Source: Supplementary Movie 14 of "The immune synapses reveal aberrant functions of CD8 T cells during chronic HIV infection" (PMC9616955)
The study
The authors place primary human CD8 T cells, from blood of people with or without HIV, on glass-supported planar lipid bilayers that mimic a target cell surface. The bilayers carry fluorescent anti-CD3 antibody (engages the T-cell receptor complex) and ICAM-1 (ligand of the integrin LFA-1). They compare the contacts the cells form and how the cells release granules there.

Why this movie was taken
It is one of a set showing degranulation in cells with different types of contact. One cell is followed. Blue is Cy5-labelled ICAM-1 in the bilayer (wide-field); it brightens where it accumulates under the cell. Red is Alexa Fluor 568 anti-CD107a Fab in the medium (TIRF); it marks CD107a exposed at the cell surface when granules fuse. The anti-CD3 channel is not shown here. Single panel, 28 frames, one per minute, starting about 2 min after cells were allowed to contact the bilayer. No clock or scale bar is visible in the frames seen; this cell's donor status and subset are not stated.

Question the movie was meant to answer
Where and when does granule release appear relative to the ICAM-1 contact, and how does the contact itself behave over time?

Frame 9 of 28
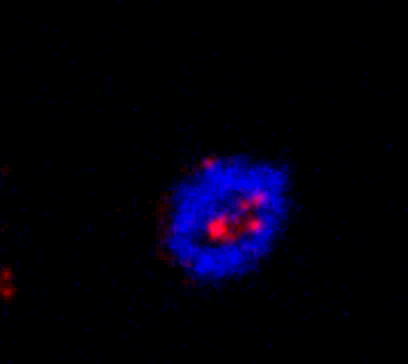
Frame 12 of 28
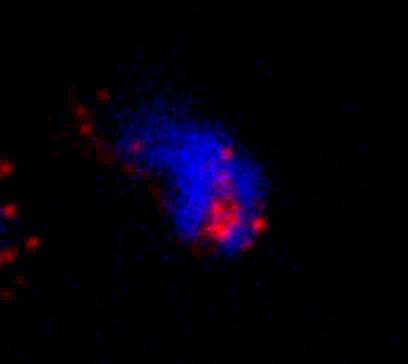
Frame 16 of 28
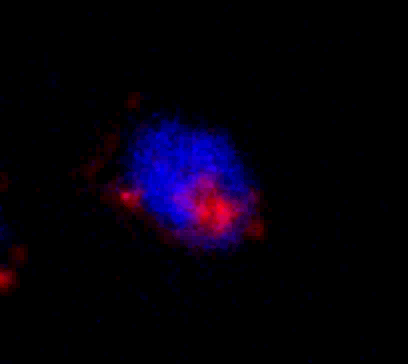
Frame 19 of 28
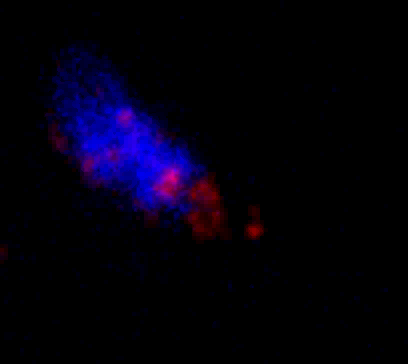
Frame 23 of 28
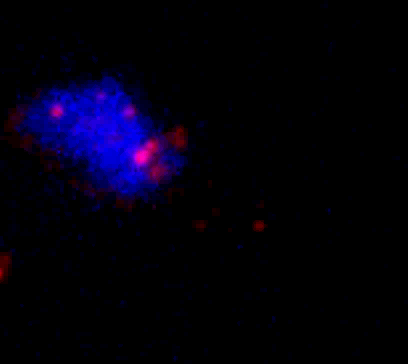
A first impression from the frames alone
A CD107a-marked, ICAM-1-poor membrane fringe appears before adhesion advances on that side. Seen: a faint fringe appears on one flank in frames 8 to 10 while the ring is still closed. In frame 11 it forms a thin arc separated from the ICAM-1 edge by a dark gap. Weak ICAM-1 then fans out on that side in frame 12. The fringe reaches out again in frames 16 to 17 before the advance of frames 18 to 19. In frame 20 it lies ahead of a region that gains ICAM-1 by frame 23. Inference: the cell may be polarised before its ring breaks, with a thin protrusion that touches the bilayer without LFA-1 binding and later converts to adhesion. Surface CD107a would then report hidden membrane that ICAM-1 misses.

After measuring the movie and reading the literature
Adhesion-poor rim beside T cell; colours probably misaligned
In one crawling T cell a faint rim of degranulation marker lies outside the adhesion zone, but a cell that stays put shows a rim biased to the same side of the image, so part of it is probably colour misalignment and the rest fits the adhesion-poor front already known in crawling T cells.

A T cell with a symmetrical adhesion ring can open it and crawl away. The first reader proposed that a CD107a-marked, ICAM-1-poor fringe foretells the side on which this happens.

The test that this claim most needs, a second migrating cell or bead-registered channels, cannot be run: only one CD107a kinapse was published (Movies 13 and 14 are the same cell) and no bead image exists. The best available control came out against it. A faint rim biased to the left or lower left also occurs in 2 of 2 testable cells that do not migrate, clearly in Movie 10, weakly in Movie 15.

The fringe itself is seen: left of the ICAM-1 edge in frames 8-10, as an arc in 11-12, on the left flank later. It stays near 160-195 degrees while new adhesion goes to about 120-150. Red is displaced left and down from blue by similar amounts in Movies 10 and 14, and anti-CD3, also TIRF, in the same sense in 7 of 7 frames. An optical offset is my inference. Against it, the red core of Movie 14 lies right of the ring hole in 5 of 7 frames. The larger correction removes 70% of the frame 8 fringe, 52% in frame 9, 36% in frame 10 and 2% in frame 11, and adds red on the opposite side. Red near the cell triples from frame 7 to 10, so onset may reflect visibility.

So a real protrusion remains, clearest in frame 11. Fringe area gains ICAM-1 within three frames more than matched area in 11 of 15 frames, with or without correction; 4 of 15 go the other way. Frame 8 supports the reader (0.88 v 0.42 uncorrected); frame 9 does only after correction. These are serial frames of one cell. Frame 17 may include a neighbour, and hidden weak ICAM-1 may explain about half of frames 9-10.

ICAM-1-poor fronts are known. The Movie 5 legend names a dSMAC under the leading lamellipodium; Fig. 1c and Supplementary Fig. 2c show it. In Movie 5 such contact gains ICAM-1 more than non-contact area in 15 of 15 next-frame steps, but only 10 of 14 two-frame steps. Related work describes lamellipodia in symmetric synapses and rear-graded LFA-1. Only the CD107a outline is unreported in what I read; Supplementary Figs 1 and 12 were not viewed.

Verdict: observation partly confirmed. An ICAM-1-poor protrusion at the opening ring is supported in this cell and ordinary; polarity before opening is not established. That the fringe is general membrane without LFA-1 binding is untested.

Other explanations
A. Polarity before ring opening, as proposed (about 20-25%). For: f8 fringe gains ICAM-1 (0.88 v 0.42 uncorrected; 1.00 v 0.42, n=113 px, after the smaller shift), f9 does after either correction (0.37 v 0.32; 0.63 v 0.24), and corrected f9-10 angles of 122 and 120 deg match new ICAM-1 at 125-130. Against: f9 uncorrected is worse than control (0.19 v 0.45); only 56 px remain in f8 after the larger shift; the ring is already oval or closing by f9-10; same-side rim in 2 of 2 non-migrating cells; one event.
B. One-sided TIRF illumination (about 15% as cause of the bias). For: fixed image direction. Not separable from misregistration without raw data; displaced anti-CD3 core fits misregistration better.
C. Time lag between channels. Against: same bias in a stationary cell.
D. Neighbour's membrane or debris. Possible in f17, where red reaches the image edge; less likely for the f11 arc.
E. Weak ICAM-1 hidden by display clipping. Halving the ICAM-1 threshold cut f10 from 1529 to 739 px and f9 from 1311 to 744, but f11 only to 1599; so it may explain about half of f9-10.

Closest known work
NEAREST: PMC9616955 (source, opened; Movie 5 legend): ICAM-1-poor lamellipodium/dSMAC at the kinapse front, by IRM. Left over: only that CD107a label also outlines such a zone in one cell, and its timing, which is not established.
PMC7049817 (opened): actin-rich peripheral lamellipodia already present in the symmetric T-cell synapse at 5 min, polarisation later; protrusions suggested to drive motility when symmetry breaks. Differs: actin/talin, no CD107a or ICAM-1 lag.
PMC2994845 (opened): migrating T lymphocytes have an F-actin-rich leading edge, LFA-1 graded towards the rear and a mid-cell high-affinity focal zone; but it also states that intermediate-affinity LFA-1 is at the leading edge, so ICAM-1-poor need not mean LFA-1-free.
PMC2707003 (opened): NK lamellipodia, symmetry and migration with IRM.
PMC5775504, PMC2872981: abstracts only.

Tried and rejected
Repeated frames or decoding artefact: rejected. Misregistration alone for all frames: rejected, f11 keeps 98% of its fringe. Fringe as a general predictor: 11 of 15 frames for, 4 of 15 against, with or without correction. Anti-CD3 in the fringe: not seen. Registration from the blue tail or green-red matching: failed or unstable. Red core-in-hole in Movie 14: came out opposite to the proposed offset in 5 of 7 frames. Movie 15 whole-signal centroids: red and green left of blue in all 6 frames, but weighted by the granule and CD3 core, so not used. Footprint distances above 40 px were cut off by the analysis window.

